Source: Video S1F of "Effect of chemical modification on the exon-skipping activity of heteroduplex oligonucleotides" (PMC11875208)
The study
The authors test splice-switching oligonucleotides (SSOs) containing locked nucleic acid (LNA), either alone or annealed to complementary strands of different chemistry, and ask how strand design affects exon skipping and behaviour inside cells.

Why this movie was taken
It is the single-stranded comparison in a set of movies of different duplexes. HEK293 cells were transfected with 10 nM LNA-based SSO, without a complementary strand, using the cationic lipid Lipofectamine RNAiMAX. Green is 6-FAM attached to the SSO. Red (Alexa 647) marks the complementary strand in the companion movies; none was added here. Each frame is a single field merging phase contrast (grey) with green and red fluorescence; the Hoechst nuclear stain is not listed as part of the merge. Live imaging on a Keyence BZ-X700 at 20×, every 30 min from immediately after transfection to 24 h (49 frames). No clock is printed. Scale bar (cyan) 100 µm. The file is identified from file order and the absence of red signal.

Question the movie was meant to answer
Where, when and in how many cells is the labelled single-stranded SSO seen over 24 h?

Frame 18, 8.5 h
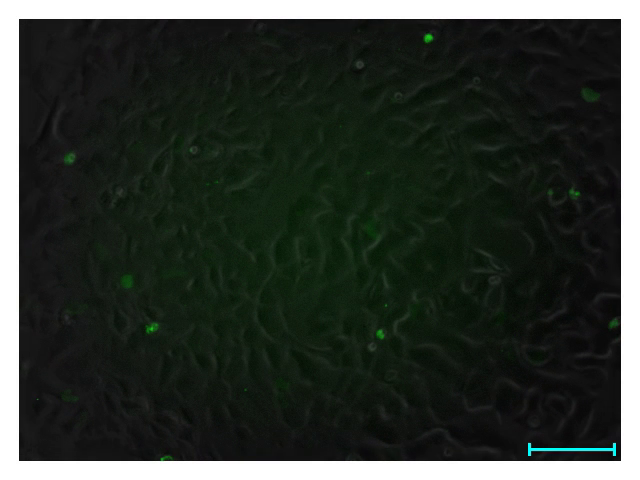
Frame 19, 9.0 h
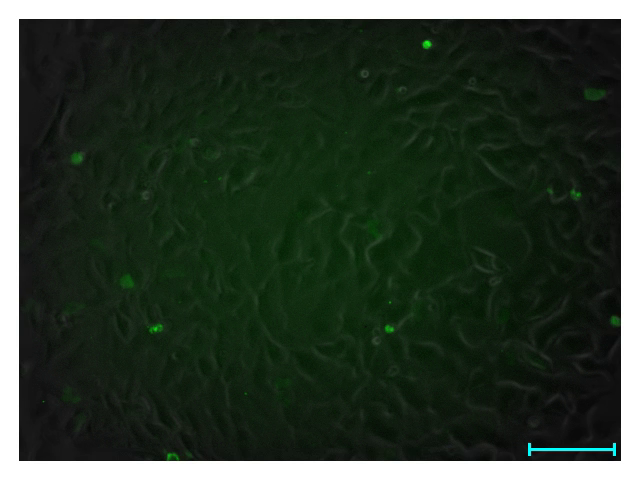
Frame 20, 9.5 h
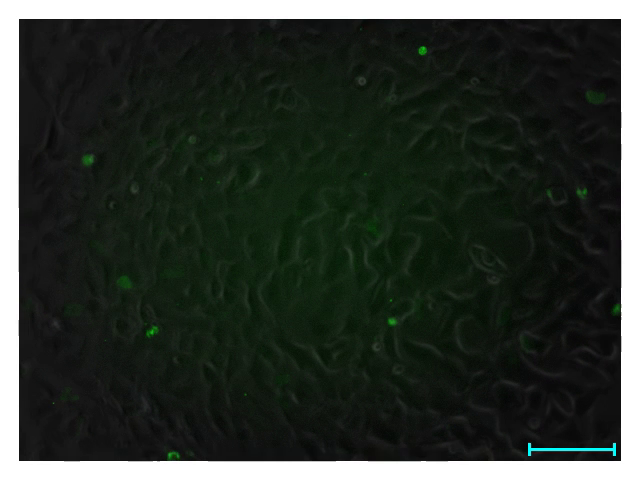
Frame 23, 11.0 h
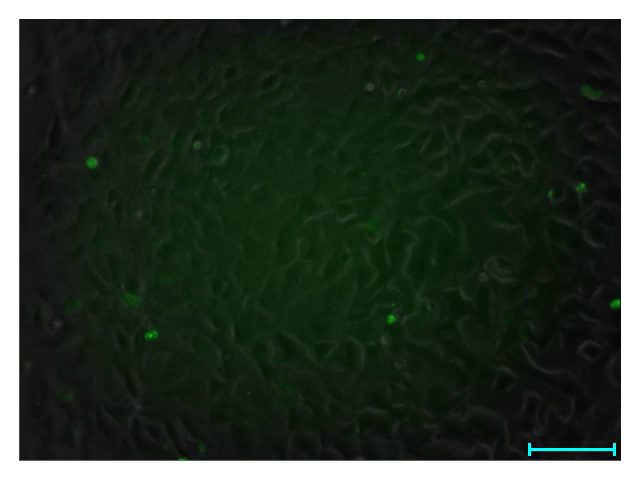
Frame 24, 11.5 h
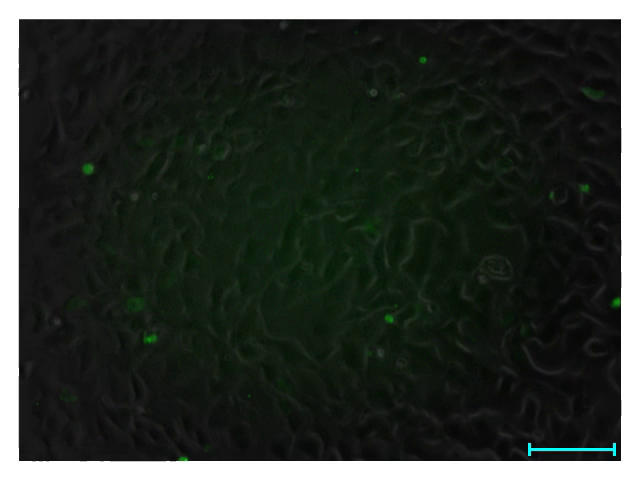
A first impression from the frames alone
The brightest arriving body loses most of its label within about half an hour and dwindles to a pinpoint. Seen: this body is among the brightest in the field at 8.0-9.5 h, is clearly smaller and dimmer at 10.0 h, and is little more than a pinpoint by 17.0 h, still near the same place. The other labelled bodies show no comparable drop at 9.5-10.0 h. The notes followed its arrival but not this loss, and it runs against the trend of compact bodies gaining label. Inference: a dying cell may have lost its contents, packed complexes may have detached or dispersed, or a labelled fragment may have left a remnant behind. If SSO was released, no visible neighbour filled with it.

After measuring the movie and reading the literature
One glowing cell remnant abruptly loses its label
In one movie, one round, brightly labelled body, probably debris from a dying cell, lost about 60% of its labelled drug signal, mostly within half an hour and without shrinking, and then dwindled to a faint dot over the next half day; why is untested.

What cannot be tested comes first. This movie has one dye, no membrane-integrity stain and no focus stack, so it cannot say why the label was lost. What it shows is one event in one body out of seven measured.

A round, bright body about 8 µm across enters at the top edge at 7.5-8.0 h and drifts over the sheet with phase-bright debris beside it. It looks like a remnant of a dying cell; that identity is inferred.

The loss is real. Total green at 10.0 h is 0.42 of the 8.5 h value, and the largest step, a halving, falls between 9.5 and 10.0 h. None of six other bodies does this: over that half hour they keep 95-113%. The body is not saturated, and no fragment appears nearby. A faint ring around it at 10.0 h could hold perhaps 15% of the missing light, so a small focus or release contribution is not excluded. One correction: the body does not shrink during the drop. It shrinks later, to about 5 µm at 17 h, and keeps 3.5% of its 8 h signal at 24 h. Four of the six others also fade, but far less (0.35-0.64).

A step at constant size followed by slow shrinkage suits a dead-cell body whose membrane gives way and releases soluble label. One sphere from a blebbing cell in the R2 duplex movie loses 33% of green and 31% of red in one half hour after correction for a merged piece. That is a weak relative, not a repeat: the sphere is partly saturated, and its whole cluster loses more green than red (31% against 18%).

The main rival is uptake by a neighbour, where acid dims fluorescein and digestion shrinks the remnant. A different R2 cluster loses 74% of green but only 12% of red over 7 h. The R2 evidence therefore points both ways, and I hold leak at 42% and engulfment at 28%.

The paper does not describe such bodies in the passages read. It says nuclear green did not disappear, and Figure 3 shows this condition only at 24 h. The finding does not contradict it. Delayed rupture of apoptotic bodies (PMC12401683), leak of fluorescein-labelled cargo (PMC8720079) and quenching in engulfed corpses (PMC11024195) are known. What remains is one measured time course of presumed debris losing labelled SSO signal, and a caution that such debris can vanish before an endpoint image. A membrane dye with a pH-insensitive SSO label would decide the cause.

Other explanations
1. Engulfment by a neighbour with acid quenching of fluorescein, then digestion: about 28%. For: size kept at first, slowing of movement around the drop, shrinkage over about 10 h; another R2 cluster loses 74% of green (9261 to 2398, 16.5-24 h) but 12% of red (20851 to 18364), while mean brightness of other green objects falls only from about 49 to about 42. Against: no engulfing cell or phagosome could be seen (the picture was too dark to exclude one); no second dye here.
2. Detachment of a labelled piece or two overlapping bodies separating: about 10%. Against: round, unchanged diameter, no fragment within 45 px.
3. Focus or height change: about 12%. For: faint ring at 10.0 h; movement slows then. Against: integrated signal falls, diameter does not widen, and it never returns. A z-stack is lacking.
4. Bleaching or exposure/display change: about 3% for the step (0 of 6 others drop). It may add to the slow phase, since 4 of 6 others fade.
5. Transfer to neighbours, or a loose lipid-SSO aggregate dispersing: about 5% together. No neighbour visibly fills.

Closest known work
Nearest: PMC12401683 (opened, passages read): apoptotic bodies stay stable about 3-6 h in culture, then rupture and release contents (NINJ1). Same: delayed content release. Differs: macrophage-derived bodies of 1-5 µm, no oligonucleotide, population assays.
PMC8720079 (opened, passages): FITC-dextrans leak from apoptotic cells in secondary necrosis. Same: fluorescein-labelled cargo lost by dying cells. Differs: dextrans, L929 cells.
PMC11024195 (opened, passages): eGFP quenches in engulfed corpses while mCherry persists. Same logic as rival 1; different probe and phagocytes.
PMC7933600 (opened, passages): two-hour imaging of HDO and ASO trafficking. Same molecule class; the passages read do not deal with dying bodies.
PMC5712531 (search opening only): non-professional phagocytes engulf corpses.
Left as new: only one single-body time course of labelled SSO loss from presumed debris; no new mechanism.

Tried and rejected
Saturation, duplicate frames and a global gain change do not explain the step. Sheet drift is small, up to 2.4 px per frame locally. My first value for the R2 sphere (45% green, 43% red) was inflated by a satellite piece merged at 8.0 h; corrected to 33% and 31%. A second main-movie candidate near (186,459) is a dim shape-changing object at the lower margin. Flagged tracks in mmc2 and mmc5 are changing or moving nuclei; R2 at (274,67) looks like a cell blurring and moving; R2 at (432,91) is a body shifting beside a nucleus. An outlined phase view was too dark to judge engulfment.

